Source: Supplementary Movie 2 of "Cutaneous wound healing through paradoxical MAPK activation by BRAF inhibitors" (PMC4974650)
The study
The authors test what the BRAF inhibitor vemurafenib, a melanoma drug, does to cultured human skin cells and to skin wounds in mice, and whether the MAPK (MEK/ERK) pathway is involved.

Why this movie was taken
It is the drug-treated half of a scratch assay; Supplementary Movie 1 is the control in saline and DMSO without vemurafenib. Adult human epidermal keratinocytes (HEKa, BRAF wild-type) were grown as a monolayer in a 96-well plate, scratched with a 96-pin tool, washed, and kept in medium with 1.5 µM vemurafenib. An automated microscope inside the incubator (Incucyte) took the pictures. One greyscale panel, with no fluorescent marker described for this assay; the vertical cell-free band in the first frame is the scratch. The printed clock runs from day 0, 0:00 to day 1, 0:00 (24 h); with about 25 distinct frames, this suggests roughly one per hour. Scale bar 300 µm.

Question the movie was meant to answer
How do keratinocytes on either side of a scratch behave over time when vemurafenib is present?

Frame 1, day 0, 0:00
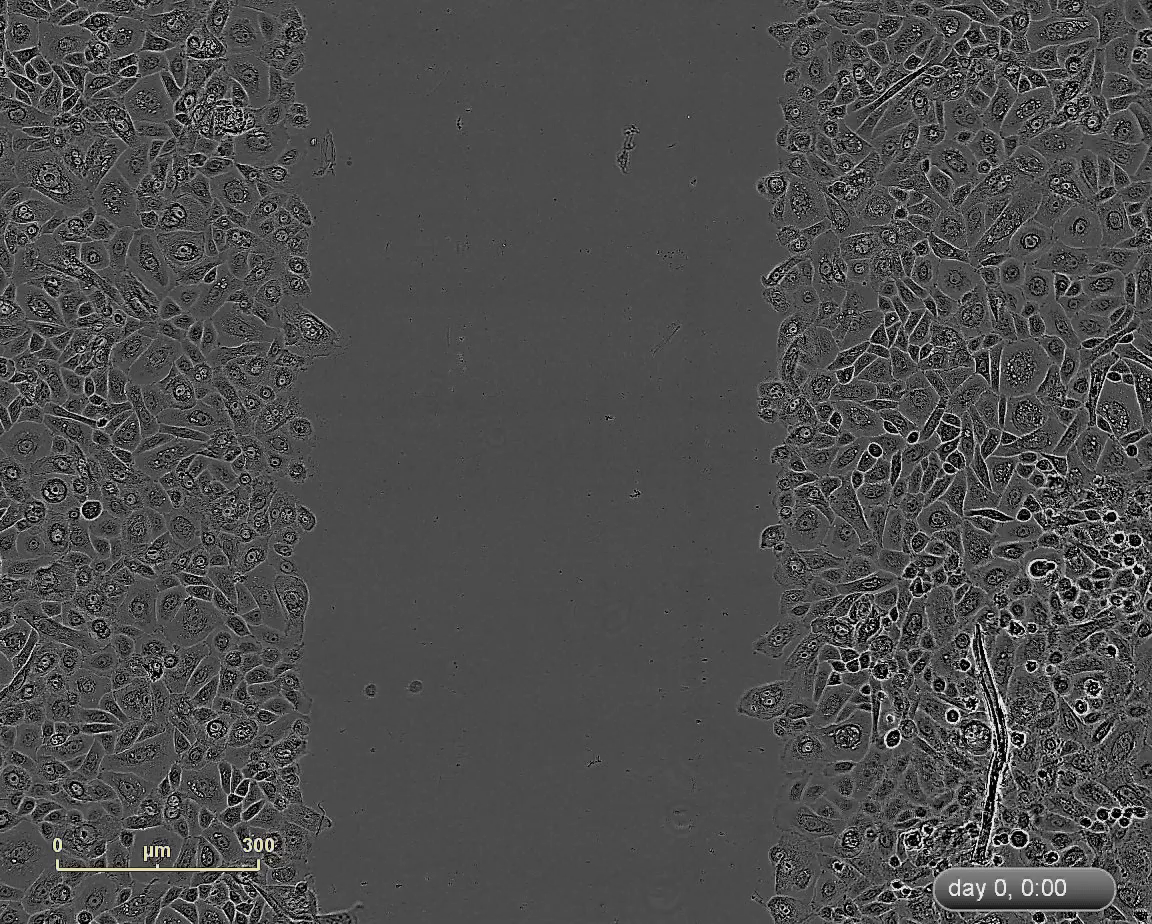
These adult human keratinocytes form a single-layered epithelial sheet, gripping the substrate through integrins and, in such sheets generally, one another through cadherin junctions and desmosomes. When a scratch removes neighbours, keratinocytes at the free edge normally polarise toward the space, extend Rac- and actin-driven lamellipodia and pull followers along. EGFR ligands and ERK signalling promote this movement, while division adds cells more slowly. Vemurafenib blocks MAPK signalling in BRAF-mutant melanoma, but in BRAF wild-type cells with upstream RAS activity it can paradoxically raise ERK activity by transactivating RAF dimers. The experiment asks whether the drug alters the sheet's response to the gap; ERK itself is not visible here.

At this point the sheet is freshly wounded and has barely responded. The two margins face each other across roughly 700 µm of essentially cell-free substrate, still fairly straight, and most border cells are compact, with only a few reaching outward. Behind them the sheet is nearly confluent and mixed: small polygonal or spindle cells lie among large, flat, granular ones, probably more differentiated or senescent. Rounded, refractile cells clustered deep in one sheet could be dividing, dying or loosely attached; one frame cannot tell.

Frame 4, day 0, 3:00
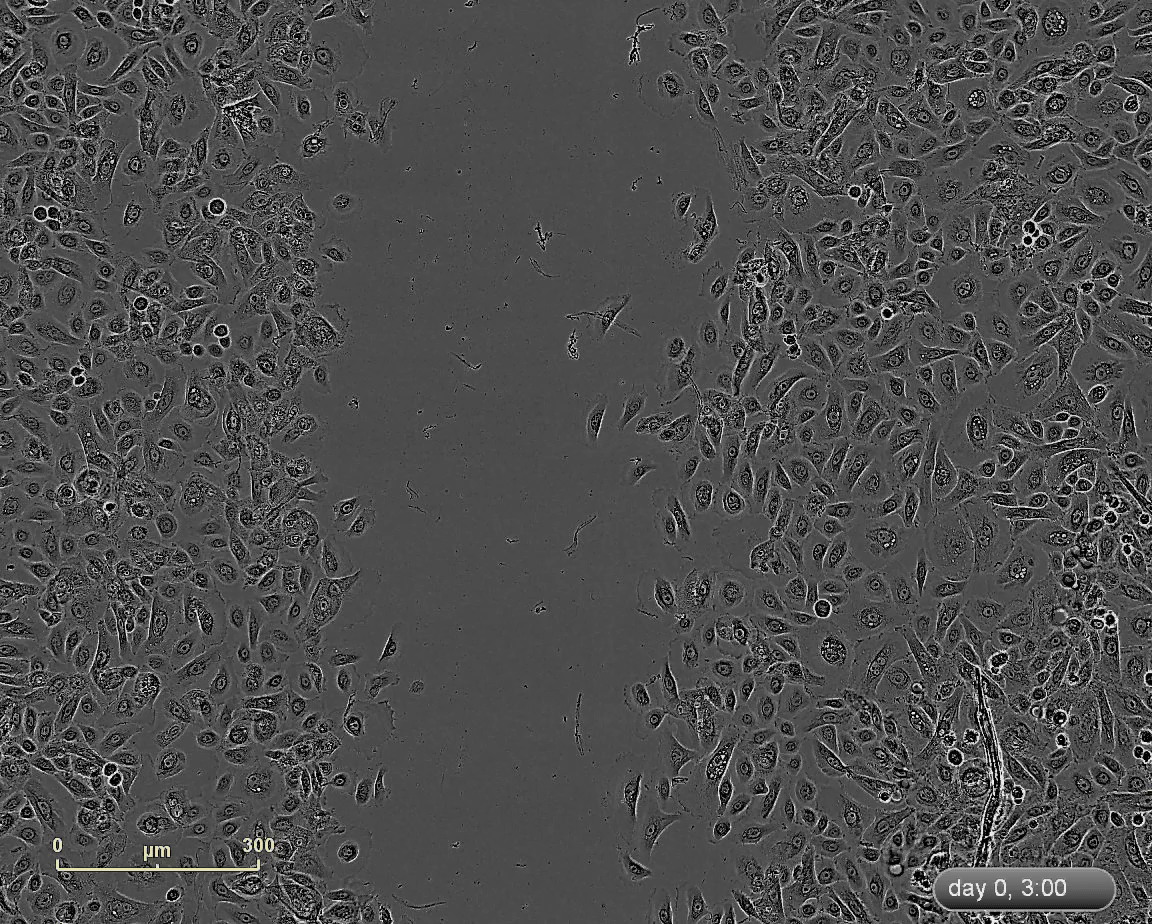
Both keratinocyte sheets have begun migrating into the wound, but unequally. After little advance in the first hour, when border cells were probably polarising and building adhesions, the margins pushed forward, narrowing the gap from about 700 to roughly 480 µm. One sheet moved about three times farther than the other, and several of its elongated cells now crawl ahead singly or in small groups, suggesting loosened cell–cell contacts. Broad, thin lamellae front some border cells, consistent with Rac-driven actin protrusion.

Behind the faster margin, cells are spaced more widely and many are elongated, so ranks well back are moving too; this redistribution, rather than new cells, must supply most of the advance in three hours. Bright rounded doublets have appeared in both sheets, probably divisions, which partly answers the earlier uncertainty, although some rounded cells may be dying. Wounding alone triggers some movement, but in the vehicle control well the gap is still about 670 µm at 3 h, so the fast start belongs to the treated well. Paradoxical ERK activation could drive it, but ERK is not visible here.

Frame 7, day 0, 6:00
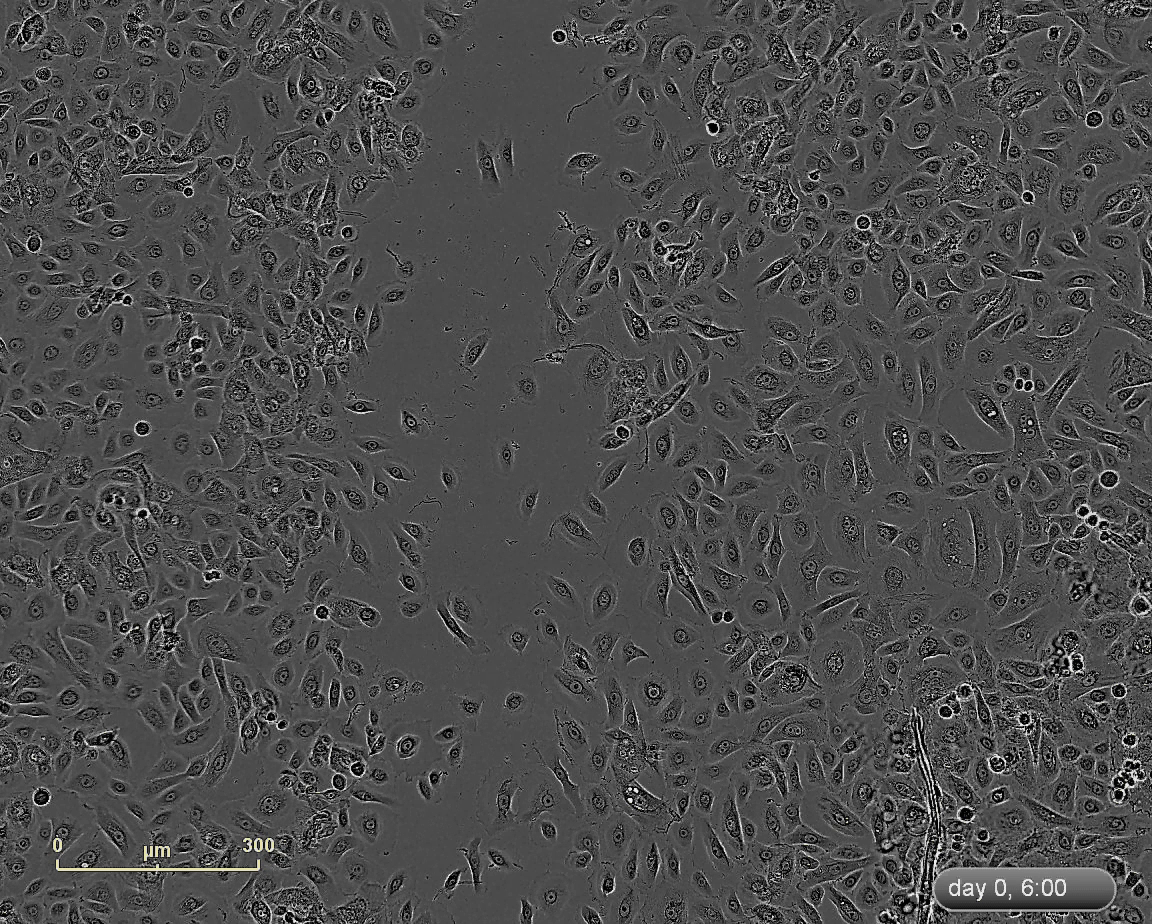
Both keratinocyte sheets are still migrating inward, and the less advanced one has caught up in style: its border cells, compact at 3 h, now elongate and leave the margin singly. Between most of the two fronts the gap has roughly halved, from about 500 to 250 µm. Closure is therefore at least as fast as before, with the originally faster sheet still contributing more.

Scouts from the two sides now come close together, especially where the gap is narrowest, but no continuous bridge has formed. Many advance as separate spindles with open substrate between them, strengthening the case for loosened contacts over a tightly coupled sheet.

Deep in the faster sheet, a fibre-like strip shifts tens of micrometres toward the gap, probably carried by cells beneath it, while a pair of very large, flat cells nearby barely moves. Motility is thus uneven, plausibly lower in differentiated or senescent cells. Rounded doublets remain scattered, so divisions probably add little yet.

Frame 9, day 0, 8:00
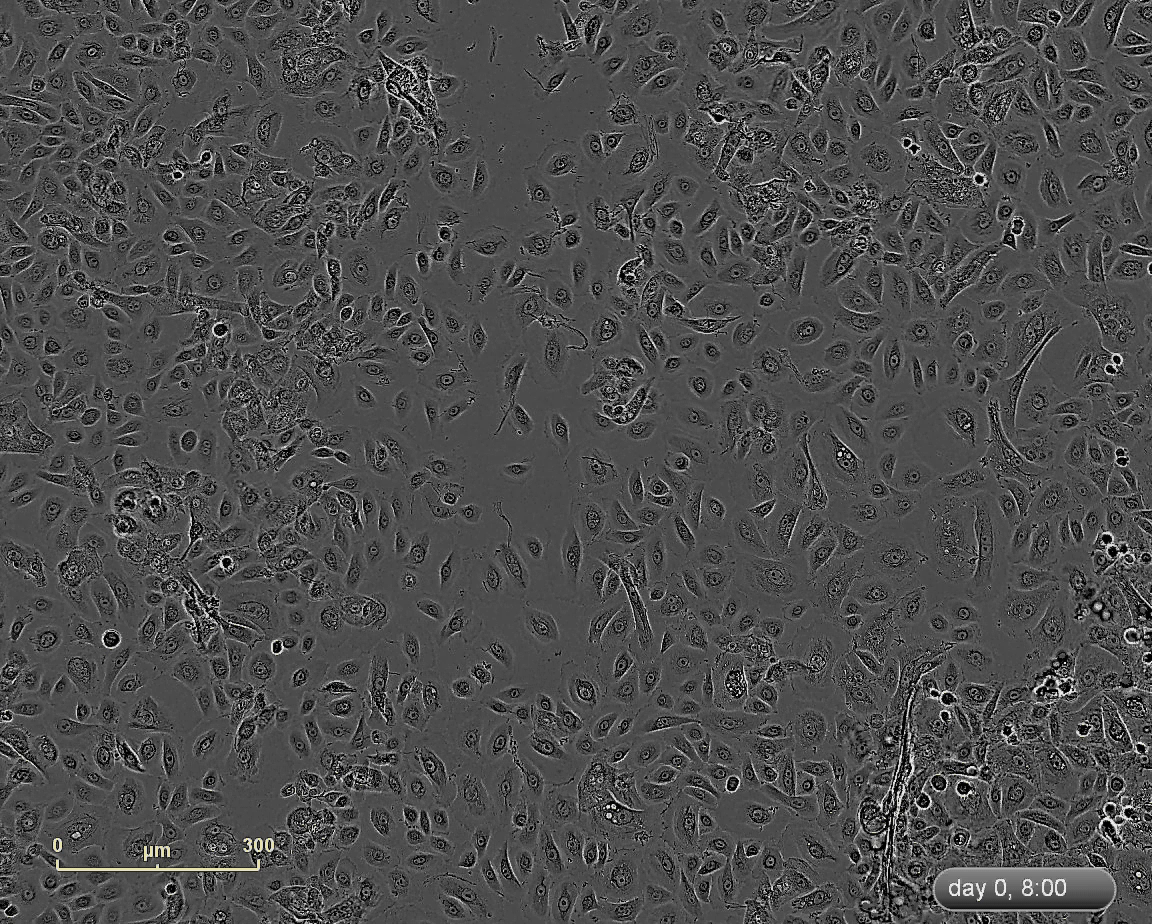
The two keratinocyte fronts are now meeting. Over roughly the lower third of the wound, crawling cells have spread across the whole former gap, so the original margins can no longer be traced there. Elsewhere a strip of about 100–170 µm remains, dotted with single spindle cells. The sheets therefore meet by scattered cells mingling rather than as two continuous edges. Cells that touch may now slow by contact inhibition and rebuild cadherin junctions, but neither is resolved here.

Cells well behind the faster margin keep supplying this advance: a large cell with bright vacuoles travels about 80 µm toward the wound in two hours, roughly 40 µm/h. That qualifies the earlier suggestion that large cells are sluggish, although the very large flat pair nearby still hardly moves. Open spaces persist among the rear cells, consistent with redistribution outpacing division. ERK may sustain this motility, but the movie cannot show whether vemurafenib raised it.

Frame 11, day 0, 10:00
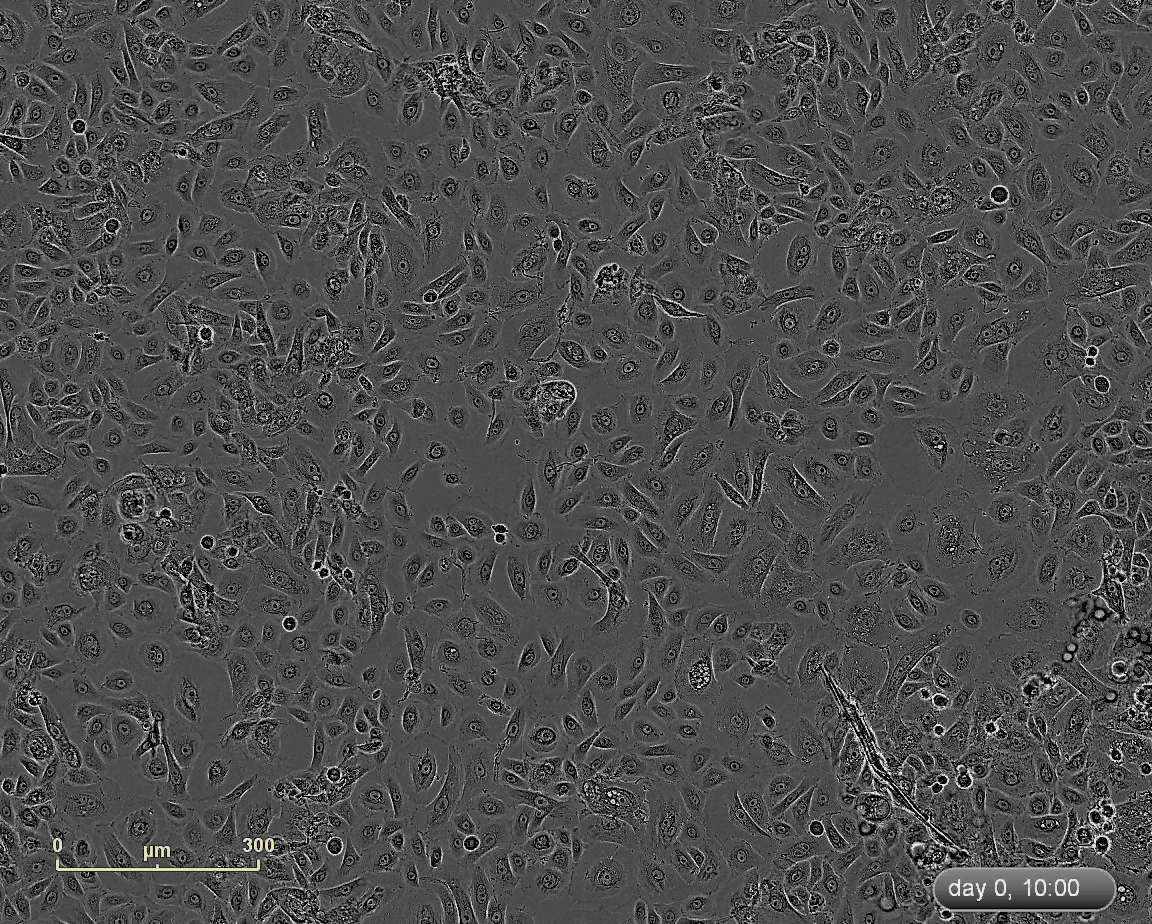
The two keratinocyte populations have now bridged almost the whole wound. The strip still open at 8 h is occupied along its length by scattered cells, and the original margins can no longer be traced. The largest remnant is a cell-free patch, roughly 100–150 µm across, midway along the former gap. Bridging is not restoration: many cells remain spaced apart, so the defect has been spread through the sheet, and full confluence will need further spreading or division. A bright doublet inside the former wound may be a division.

Migration is starting to ease as the fronts merge. Trackable cells across the sheet move about 35 µm/h up to 9 h but a little under 20 µm in the next hour, as contact inhibition could produce. The slowing is not uniform: one large vacuolated cell crossing from the faster sheet drops from about 40 to 15–20 µm/h, while others keep moving where substrate is free. One of the very large flat pair stays put while its narrow partner widens and shifts away.

A long fibre-like strip, which had drifted with the cells around it, now swings round with its ends moving oppositely, so it is loosely attached and no longer reports migration.

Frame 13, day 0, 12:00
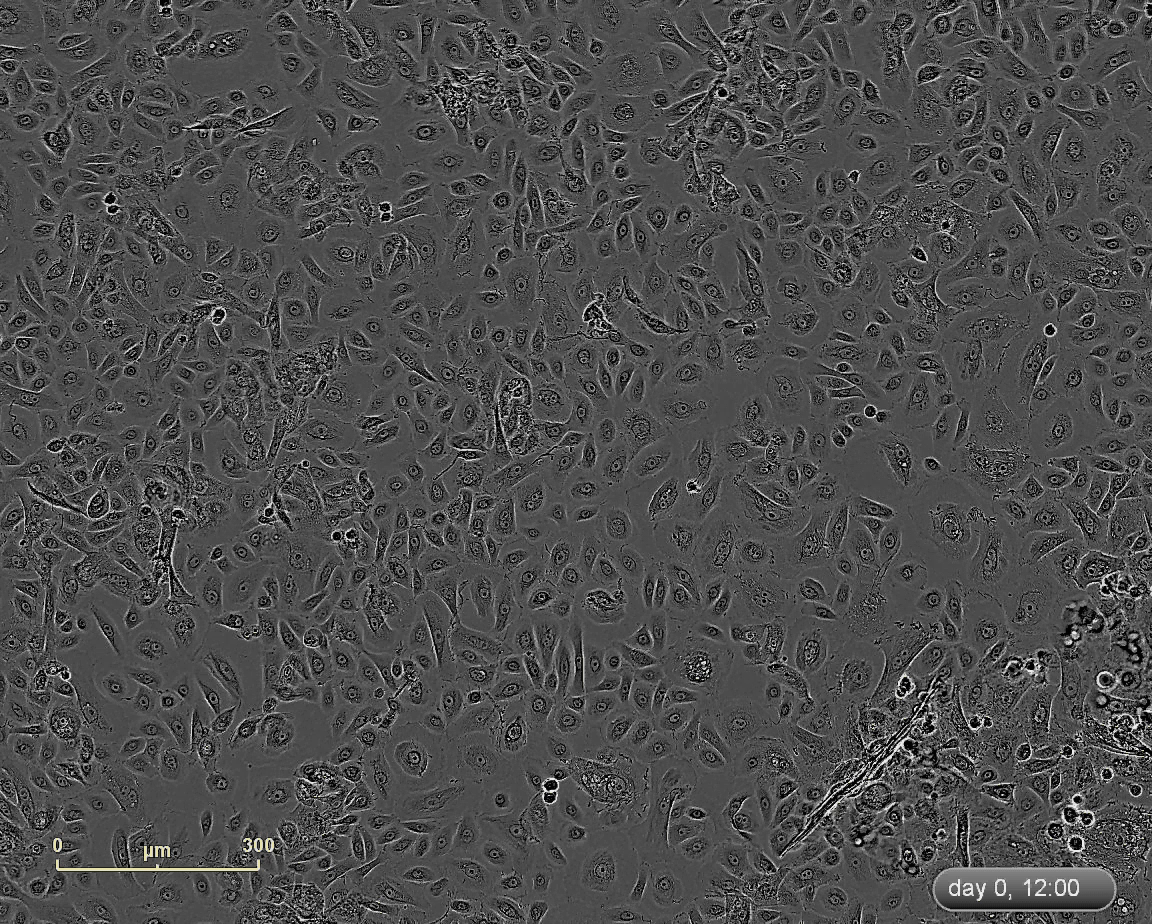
The keratinocytes have moved from closing the wound to evening out their spacing. The last clear cell-free patch along the former gap, 100–150 µm across at 10 h, is now populated by small oval and spindle cells, leaving only irregular clearings between cells, including behind the originally faster margin.

The slowing holds up: trackable cells now move about 20–25 µm/h, and two large vacuolated cells lying in the former gap have moved only about 10–30 µm in two hours. With more neighbours in contact, keratinocytes probably lose protrusive polarity, though adhesion and Rac signalling are not visible. The change is not uniform. Beside the large flat pair, a narrower vacuolated cell in an open clearing has crawled roughly 60 µm toward the former wound behind a broad, smooth lamella, while the two flat cells themselves hardly move. Strong protrusion therefore persists where space remains.

The bright doublet inside the wound is gone within an hour, as expected if daughters had flattened after division, but detachment could look the same. New doublets elsewhere suggest proliferation continues under vemurafenib.

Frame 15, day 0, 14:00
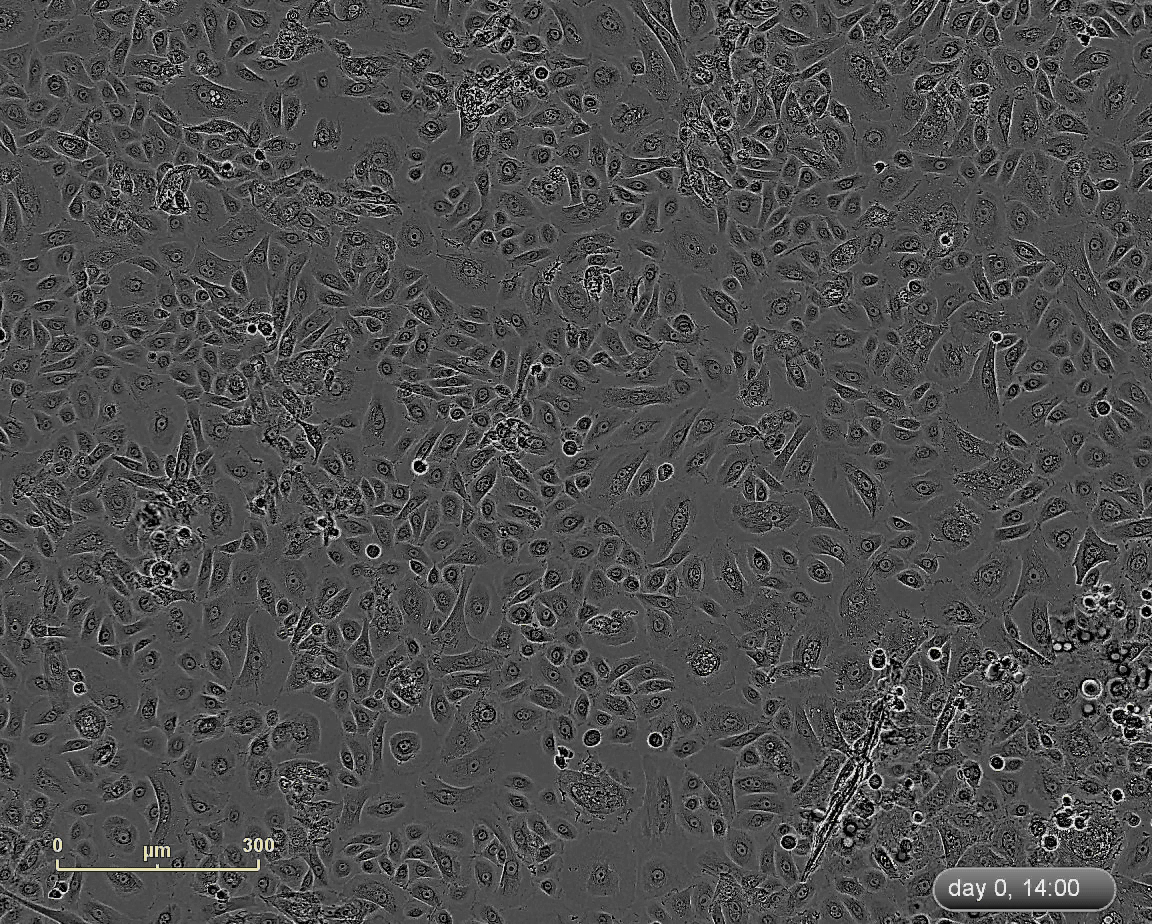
The keratinocytes are now filling leftover clearings, with no wound edge left to guide them, and motility appears to depend on local space. Two large vacuolated cells within the former gap shift only about 15–25 µm in two hours. The vacuolated cell with the broad lamella, in a looser part of the originally faster sheet, keeps crawling toward the former wound at about 35 µm/h. Smaller cells enter the clearing beside it, while the broad member of the very large flat pair stays put. Contact inhibition where cells crowd could explain this contrast, but so could differences in differentiation.

Division probably contributes more visibly now. Near the former wound, a rounded pair appears at 13 h and has lost its rounded form by 14 h, as expected of daughters respreading. Several single rounded cells with bright rims also stand out, probably entering mitosis, although some may be detaching. Vemurafenib has therefore not obviously stopped the cell cycle, but a change in its rate cannot be judged here.

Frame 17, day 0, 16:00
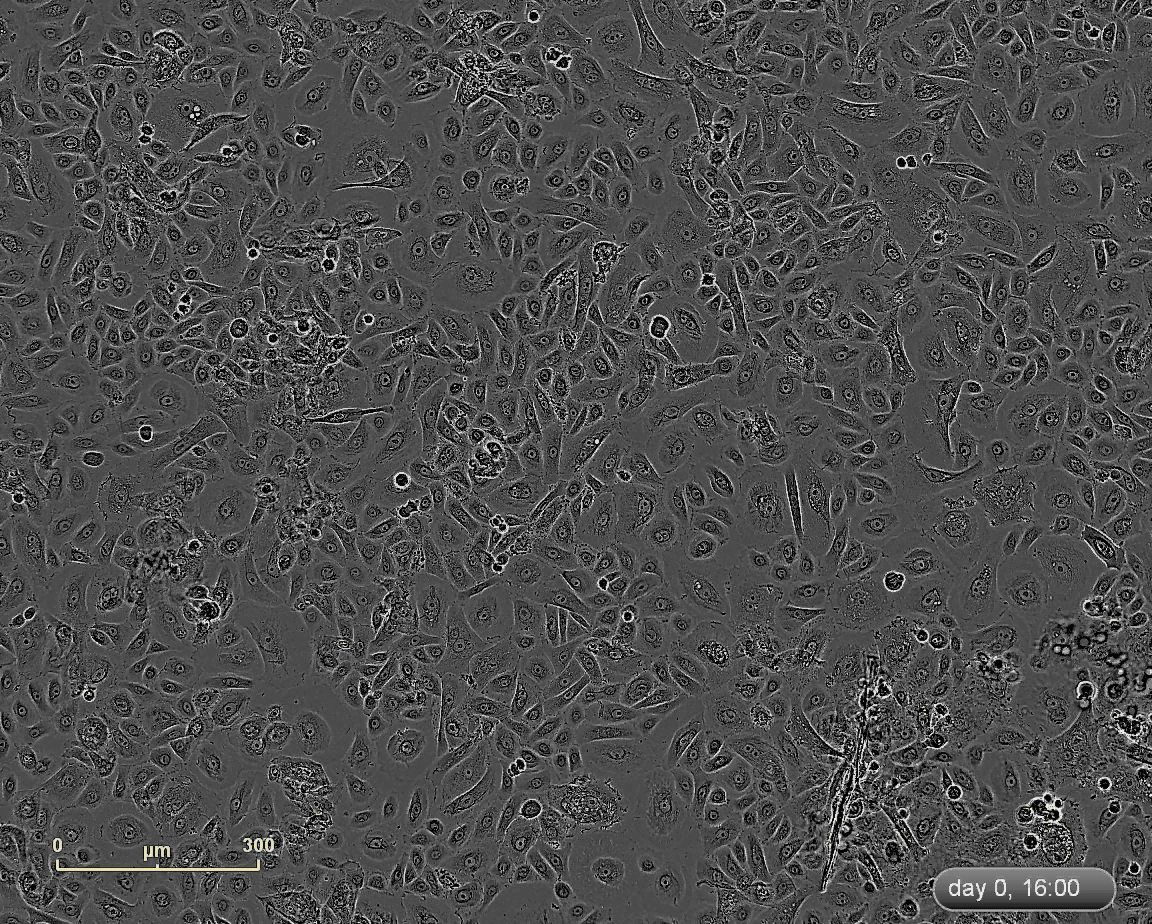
With no wound edge left, the keratinocytes continue local infilling and turnover, and net movement across the old gap is no longer obvious. The vacuolated cell with the broad lamella still crawls toward the former wound at roughly 35 µm/h, while the very large flat cell it started near hardly moves. It now lies against a thin spindle neighbour, so whether it slows next would test contact inhibition. Small cells occupy much of the space it left. Nearby, an elongated cell becomes crescent-shaped behind a broad, smooth lamella, so strong protrusion, probably Rac-driven, persists where space allows.

Division now has better support: in the originally faster sheet, a tight rounded doublet at 15 h is replaced at 16 h by two small, parallel spindle cells, as expected of daughters respreading. New doublets elsewhere suggest the cycle continues under vemurafenib. Clearings remain around some large flat cells, so the sheet is repopulated but not yet uniformly confluent.

